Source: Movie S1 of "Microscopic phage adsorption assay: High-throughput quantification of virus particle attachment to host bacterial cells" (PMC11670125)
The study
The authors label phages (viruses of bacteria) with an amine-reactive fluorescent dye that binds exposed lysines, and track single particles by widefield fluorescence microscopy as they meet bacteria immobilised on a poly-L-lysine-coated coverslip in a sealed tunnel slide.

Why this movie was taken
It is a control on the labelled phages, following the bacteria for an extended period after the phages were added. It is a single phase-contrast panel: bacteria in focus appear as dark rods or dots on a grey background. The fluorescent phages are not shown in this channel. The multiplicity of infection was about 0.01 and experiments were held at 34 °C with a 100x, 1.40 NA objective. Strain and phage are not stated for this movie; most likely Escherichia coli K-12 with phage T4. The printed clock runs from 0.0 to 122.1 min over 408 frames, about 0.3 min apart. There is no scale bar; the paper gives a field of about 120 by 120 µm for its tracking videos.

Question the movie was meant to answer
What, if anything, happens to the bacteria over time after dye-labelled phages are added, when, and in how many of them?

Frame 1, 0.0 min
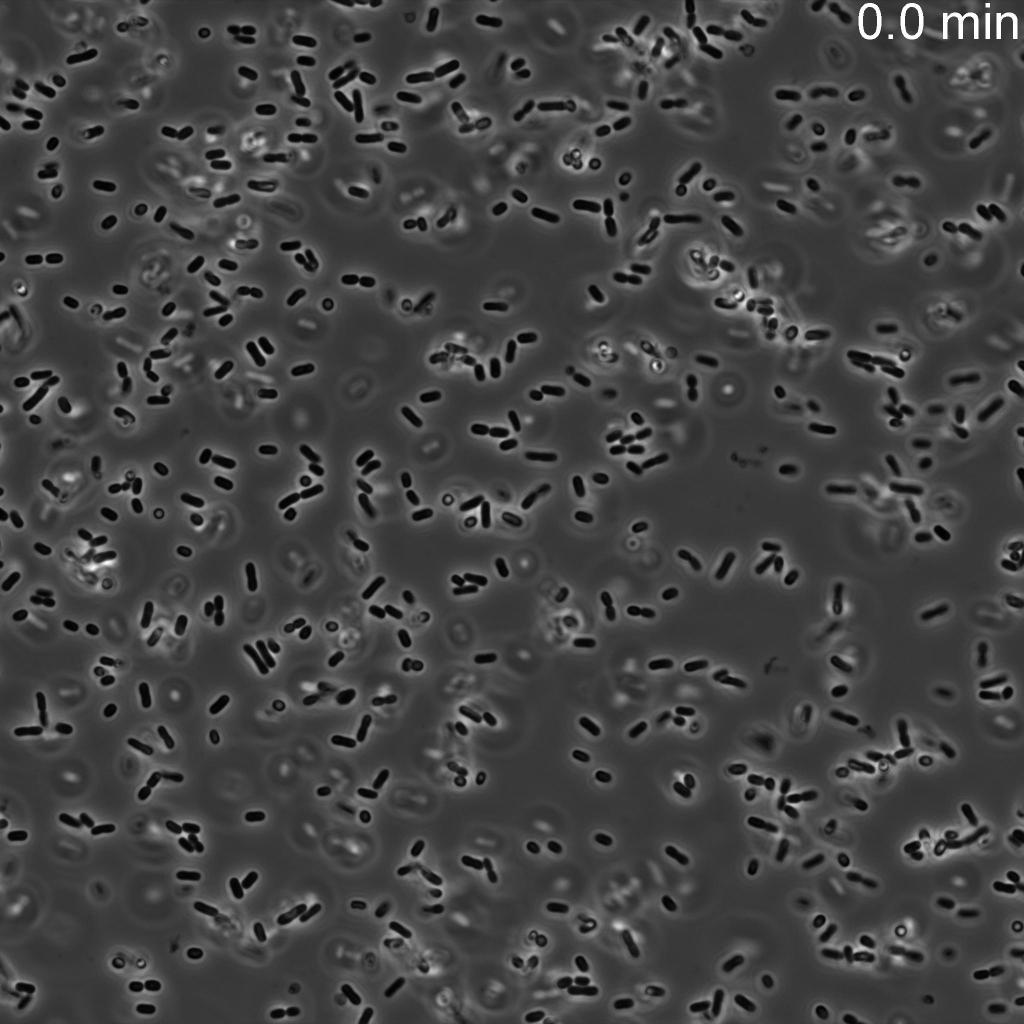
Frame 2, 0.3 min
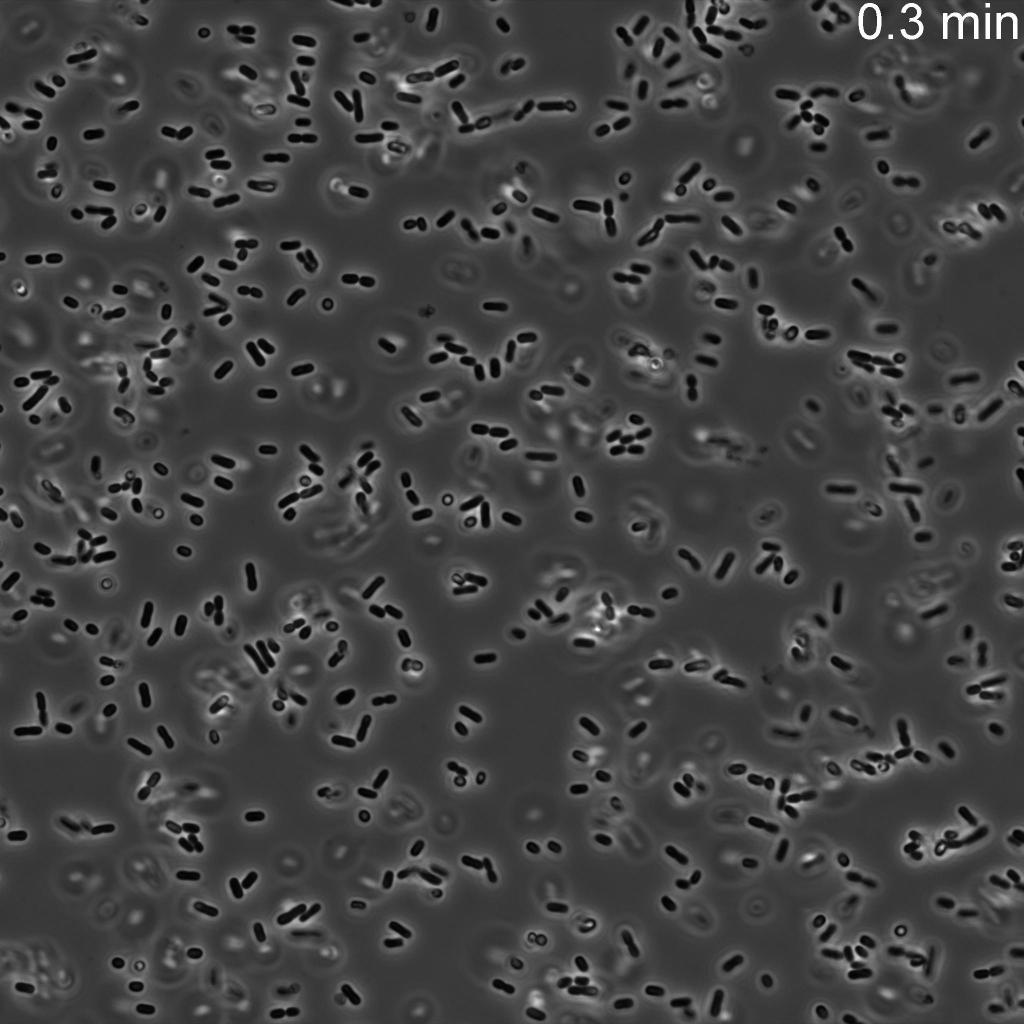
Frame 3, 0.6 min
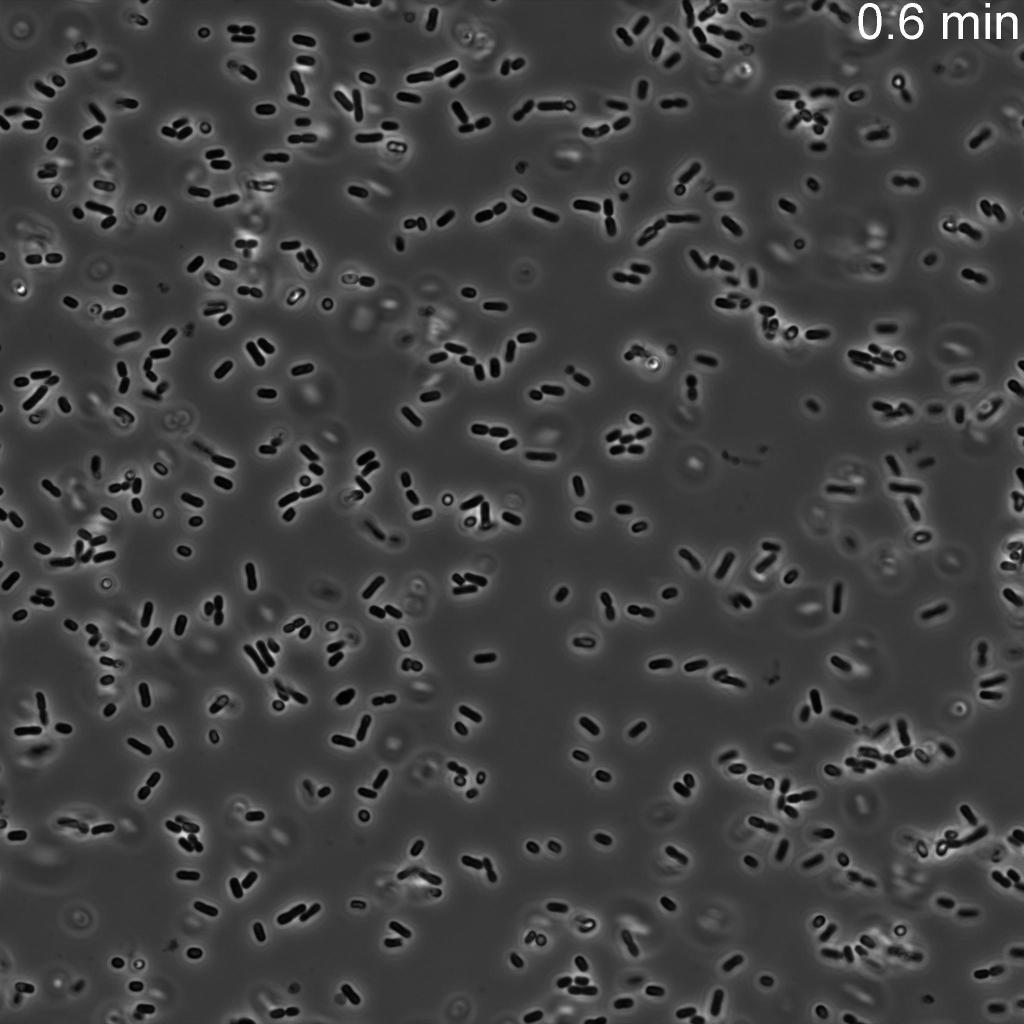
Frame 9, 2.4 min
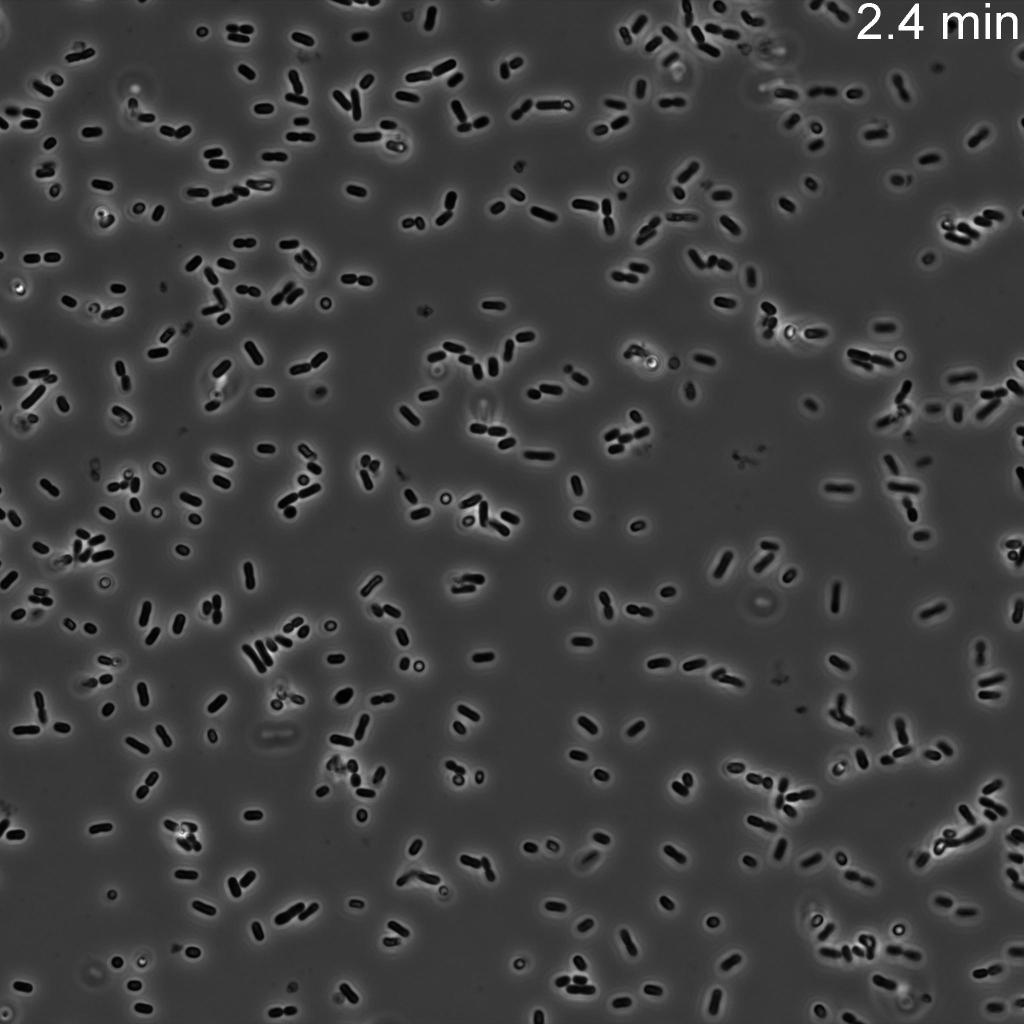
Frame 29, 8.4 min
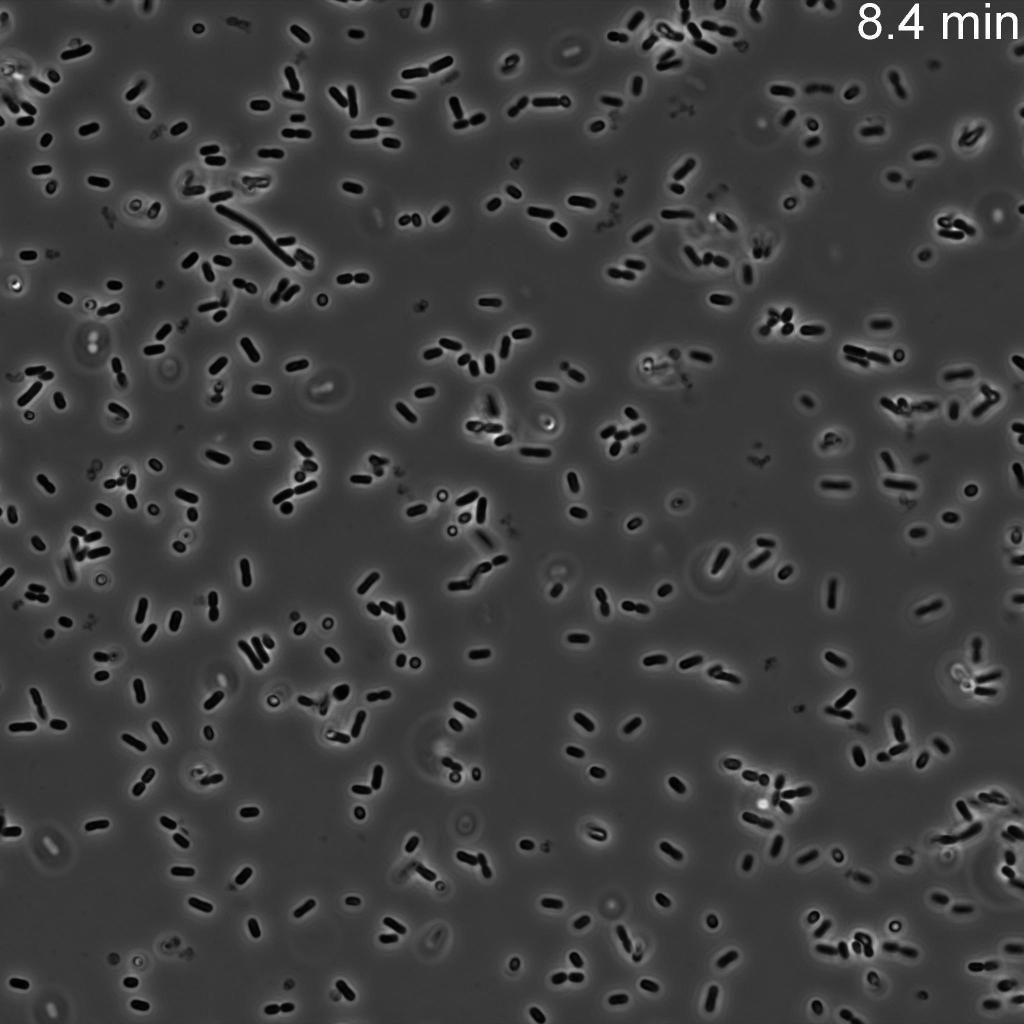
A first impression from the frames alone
Two groups of lysis about one phage cycle apart, far larger than an MOI of 0.01 predicts. Frames: about 30 attached cells burst by 8.4 min, losses slow, then a wave runs from about 22 to 42 min, peaks at 30-35 min and ends. Established knowledge: a T4-like cycle in well-fed cells lasts roughly this long. Inference: the first group was infected before the recording and its progeny caused the wave, so labelled phages would still be infectious. The early bursts alone exceed the few infections expected, so the true MOI here may be higher, most lysing cells may have been pre-infected, or a timed slide stress may contribute.

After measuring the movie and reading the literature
One wave of bacterial bursting, over steady losses
After phages were added, bacteria burst at a slow steady rate throughout the two-hour film, with one clear wave peaking at about half an hour; the separate early group that the first viewer saw could not be told apart from the steady losses.

The separate early group does not survive a closer check. Automatic counts first suggested about 50 early bursts, a near-stop at 16-20 min with a single event, and then a wave. I then looked at every ending between 12 and 24 min. The automatic methods had missed bursts in the gap: 3-4 are there, against about 9 before and 12-14 after. With corrected counts, 42 bursts in the first 20 min are compatible with a constant rate per cell (p = 0.13, or 0.08 with the lower gap count). That rate, 0.65 per 100 cell-minutes, is close to the rate after 44 min, about 0.58. A real early cluster near 4-8 min remains possible but is not shown.

What is solid is a single wave. Cells turn from dark rods to grey debris between frames. About 118 bursts between 20 and 44 min, about 88 above the background, have a median near 31 min and peak at 28-32 min. Bursting continues slowly afterwards.

The wave's timing fits a T4 cycle: 20-25 min in bulk, and half of events at 17-32 min in a comparable slide experiment. Whether the added phages or progeny of earlier bursts caused it is open. Wave bursts are no closer to early ones than chance, but phages mix too fast for that test to decide. No measured group of cells lengthened, survivors included, although the measurement recovers an imposed stretch. The cells were infected or otherwise not growing, and the published phage-free control did grow. Without a phage-free slide, cause is inferred for both the wave and the background.

The apparent conflict with an MOI of 0.01 is weak. The paper's MOI is the number of fluorescent phages in focus at one moment divided by cells. With assumed focal depth and channel height this is roughly one phage per cell overall. It therefore neither predicts few lysed cells nor, by itself, excludes lysis from without.

The paper says only that most cells lysed, and the figures opened do not plot this movie. The nearest work, PMC8289217, already shows such a T4 lysis time course with a control. New here are details of timing and a caution about the dose. Interest is low to modest.

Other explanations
1. Two groups, the second being progeny of the first (the first reader's reading; about 20%). For: bins 4-8 min (about 15) are high and 16-20 (3-4) low; 20-30 bursts at an assumed 50-150 phages would give over one hit per cell per min. Against: constant early rate not rejected; early rate equals late rate. Wave bursts are not nearer early sites (73.5 px, null 61.7-75.4, p closer 0.91; an earlier run on fewer events also null, p 0.54). That test has almost no power, since phages spread about 63 um in 5 min. Progeny of the steady early bursts could still feed the wave without a separate group.

2. Wave from infection by the added phages near clock zero (about 60% of the wave reading) against progeny or a mixture (about 40%): not resolved by timing or position.

3. Background from slide, wash or poly-L-lysine stress. For: steady rate over two hours, no growth, survivors included. Against: a published phage-buffer slide showed no lysis and cells multiplied, though without poly-L-lysine. Cannot be run here.

4. Background early part from infection before recording or lysis from without; late part from T4 lysis inhibition. Possible, but needs two causes for two similar rates. Untested.

5. Artefact (under 3% for the wave): debris stays where cells burst and not where they detach.

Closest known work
Nearest: PMC8289217 (opened). E. coli MG1655 with T4 at MOI 0.1, phase contrast, 1 h, 37 C: explosive lysis, ghosts, about 56% of cells lysed, half of events at 17-32 min. It had a phage-free control with growth and no lysis; no poly-L-lysine mentioned in the passages read. What is left as new here is only the per-cell timing for labelled phages on poly-L-lysine, the steady background, and the point about the snapshot MOI.

PMC11323501 (opened): model with multiple rounds of infection at MOI 0.01. Simulation only.

PMC10525195 (opened): input MOI is often misleading against adsorbed MOI. Same principle, not focal-plane counting.

PMC6832632 (opened): T-even latent period, lysis inhibition, lysis from without, in bulk.

PMC5911998 (opened): T4 latent period and adsorption constant against host growth rate.

PMC7969764 (opened): gradual T4 lysis of attached E. coli; here lysis is abrupt.

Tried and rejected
My own earlier conclusion of two groups with a near-stop at 16-20 min was withdrawn after the full visual check of endings at 12-24 min and the rate test.

Dark-object counts cannot show bursts apart from detachment. The tracker gave no debris score for 140 of 425 endings; 88 of these from the starting cohort were viewed and most were tracking breaks, but some were real missed bursts. Detector-only events: about 12 of 21 early and about 25 of 32 wave looked real; about 8 of 24 sampled late events looked doubtful.

Spatial test: null twice, almost no power. A fading of contrast before wave bursts (core -45.9 at 15 min, -42.4 at 6 min, -49.8 at burst; survivors -48.1, -48.2, -51.1) is small and could be focus or tilt, so it is not claimed. Frames 1-6 are crowded with floating cells and their counts are least sure.

